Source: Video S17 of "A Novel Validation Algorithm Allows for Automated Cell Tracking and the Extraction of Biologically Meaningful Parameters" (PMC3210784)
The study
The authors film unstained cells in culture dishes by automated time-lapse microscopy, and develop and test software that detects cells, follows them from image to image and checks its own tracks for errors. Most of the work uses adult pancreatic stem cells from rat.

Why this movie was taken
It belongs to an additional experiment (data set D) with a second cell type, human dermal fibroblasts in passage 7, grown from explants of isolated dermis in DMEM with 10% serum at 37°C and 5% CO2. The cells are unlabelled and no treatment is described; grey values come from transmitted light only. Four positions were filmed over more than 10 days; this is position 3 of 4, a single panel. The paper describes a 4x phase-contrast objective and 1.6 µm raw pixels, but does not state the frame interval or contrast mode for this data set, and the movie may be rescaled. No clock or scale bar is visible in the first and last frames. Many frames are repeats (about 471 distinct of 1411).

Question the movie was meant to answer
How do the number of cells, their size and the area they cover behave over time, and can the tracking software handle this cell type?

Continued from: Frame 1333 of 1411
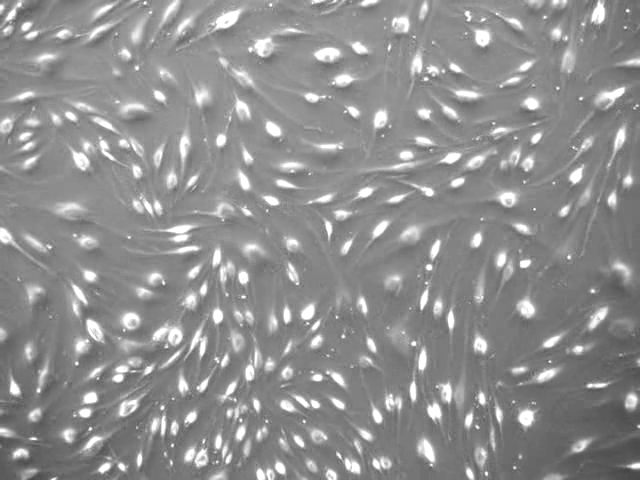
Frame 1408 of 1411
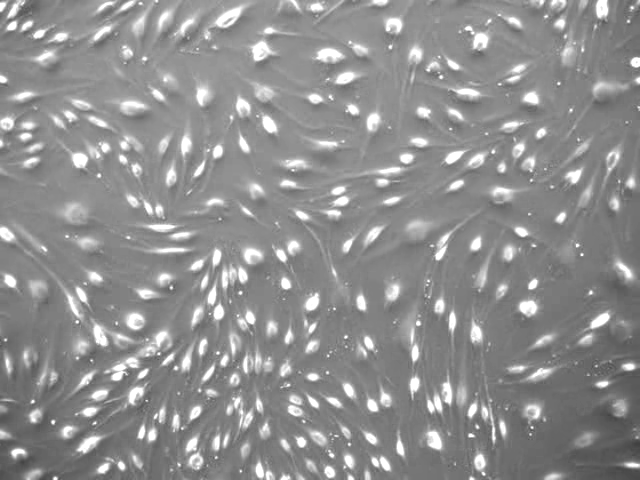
The fibroblasts end the movie still crawling and rerouting one another rather than locking into a fixed sheet. Above the splayed foot, a small spindle creeps down and draws out a strand whose bright tip reaches the foot. Another spindle leaves the row above, turns onto that course and stalls with a process trailing along it, probably contact guidance by the strand. To the left, a cell climbs, stretching a thin beaded tail, while a second climbs behind it, in the opposite direction to the strand-drawing spindle.

Left of these, a flattened cell gradually becomes compact and bright over much of the interval, too slowly for ordinary mitotic rounding. At the upper right, a bright cell instead spreads into a broad, dim body. The round cell inside the lower-left arc remains undivided.

The foot creeps a little farther up toward its band, meeting the descending spindle, so this thin cell is moving, only very slowly. Overall, numbers have risen about fivefold, to roughly 270, quickly at first and hardly at all over recent intervals, although divisions continued and sparse patches remain. Local crowding, cell loss or ageing could each contribute, but overlap limits the count.

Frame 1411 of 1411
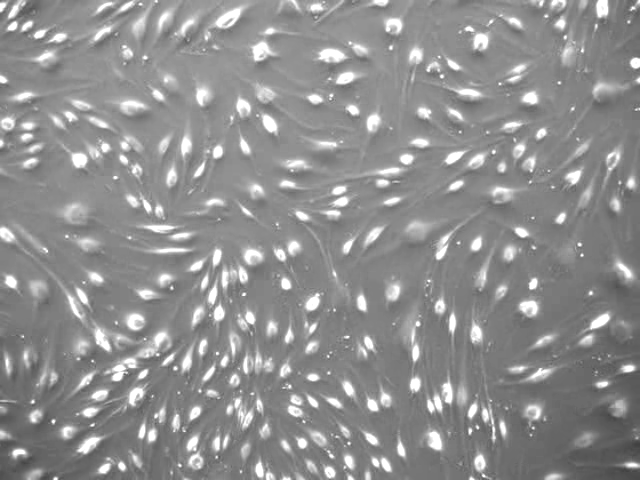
The fibroblasts do not visibly change over this last step, probably a single acquisition of about half an hour. Cell bodies in the steep lower bundle, the lower-left arc and the parallel row above keep their places and axes, and the strand reaching the splayed foot is still in place. This fits the slow crawling seen throughout, in which adhesions must turn over before a body moves appreciably, so one step cannot show that migration has stopped.

Several small beads between the cells do shift while their neighbours stay put, suggesting loosely held fragments or debris carried by the medium or tugged by thin processes. The round cell inside the lower-left arc remains undivided, and I see no new division or loss. The movie therefore ends with a crowded but still incomplete layer; this step cannot tell whether division now merely balances loss or has slowed.

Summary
Human dermal fibroblasts attach to the plastic, extend protrusions, pull through adhesions and release their tails. Division and collisions turn a scattered population into local streams. Times assume about ten days in total. At the start, roughly 50 polarised cells lie mostly alone. They reach about 110 by frame 358 (day 2.5), 170 by frame 712 (day 5) and 270 at the end. Division drives much of this: single spindles round within one step, stay compact for one to two hours, form doublets and part as two crawling cells, both in open ground (frames 7 to 28) and beside dense streams (frames 865 to 883, 1024 to 1048, 1072 to 1087, 1210 to 1240).

From frame 535 (about day 4), cells align with neighbours. From frame 853 (day 6) bundles, arches and columns dominate, but they loosen and re-form over hours, with cells travelling both ways along one axis. Encounters end in retreat, crossing or alignment. By frame 1411 the lower centre is packed with short, bright bodies, while thinly occupied patches remain.

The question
Partly. Cell number rises about fivefold: fast to frame 712, slower to about 255 near frame 1114, then by only a few per cent to frame 1411; overlap makes late counts approximate. Covered area, estimated from image texture, grows about fourfold by frame 712 and by another third by frame 1072, then stays flat, with roughly a quarter of the field still showing little texture. Size is less certain: bright bodies are about three times as long as wide at frames 181 to 535, but only about twice at the end, while their area barely changes. They become rounder rather than clearly smaller. Thin, faint margins hide true spread area. Tracking performance is not answered, because no outlines, tracks or error checks are shown.

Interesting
Streams share an axis but not a direction (frames 1072 to 1246). Collision alignment may order the layer without a leader. I am fairly sure of the two-way traffic, less of the cause. Myosin inhibition, N-cadherin knockdown and grooved substrates could separate traction, adhesion and guidance.

Growth slows while bodies round up and gaps remain (frames 1114 to 1411). Positions 1 and 4, which become denser, slow over the same period, all three gaining only about a tenth after frame 1066. A shared timing at different densities hints at medium depletion or senescence at passage 7, though local crowding and loss could also contribute. I am fairly sure of the slowing, unsure of its cause. Nuclear labels with EdU, death and senescence markers, compared across passages and with medium renewal, would test this.

Crawling cells draw out strands that bead or break, leaving fragments (frames 535 and 985), and some cells later follow strands (frame 1408). These may be retraction fibres that guide others. I am fairly sure of the shedding, unsure of the guidance. Membrane and integrin labelling, with laser cutting of strands, could test it.

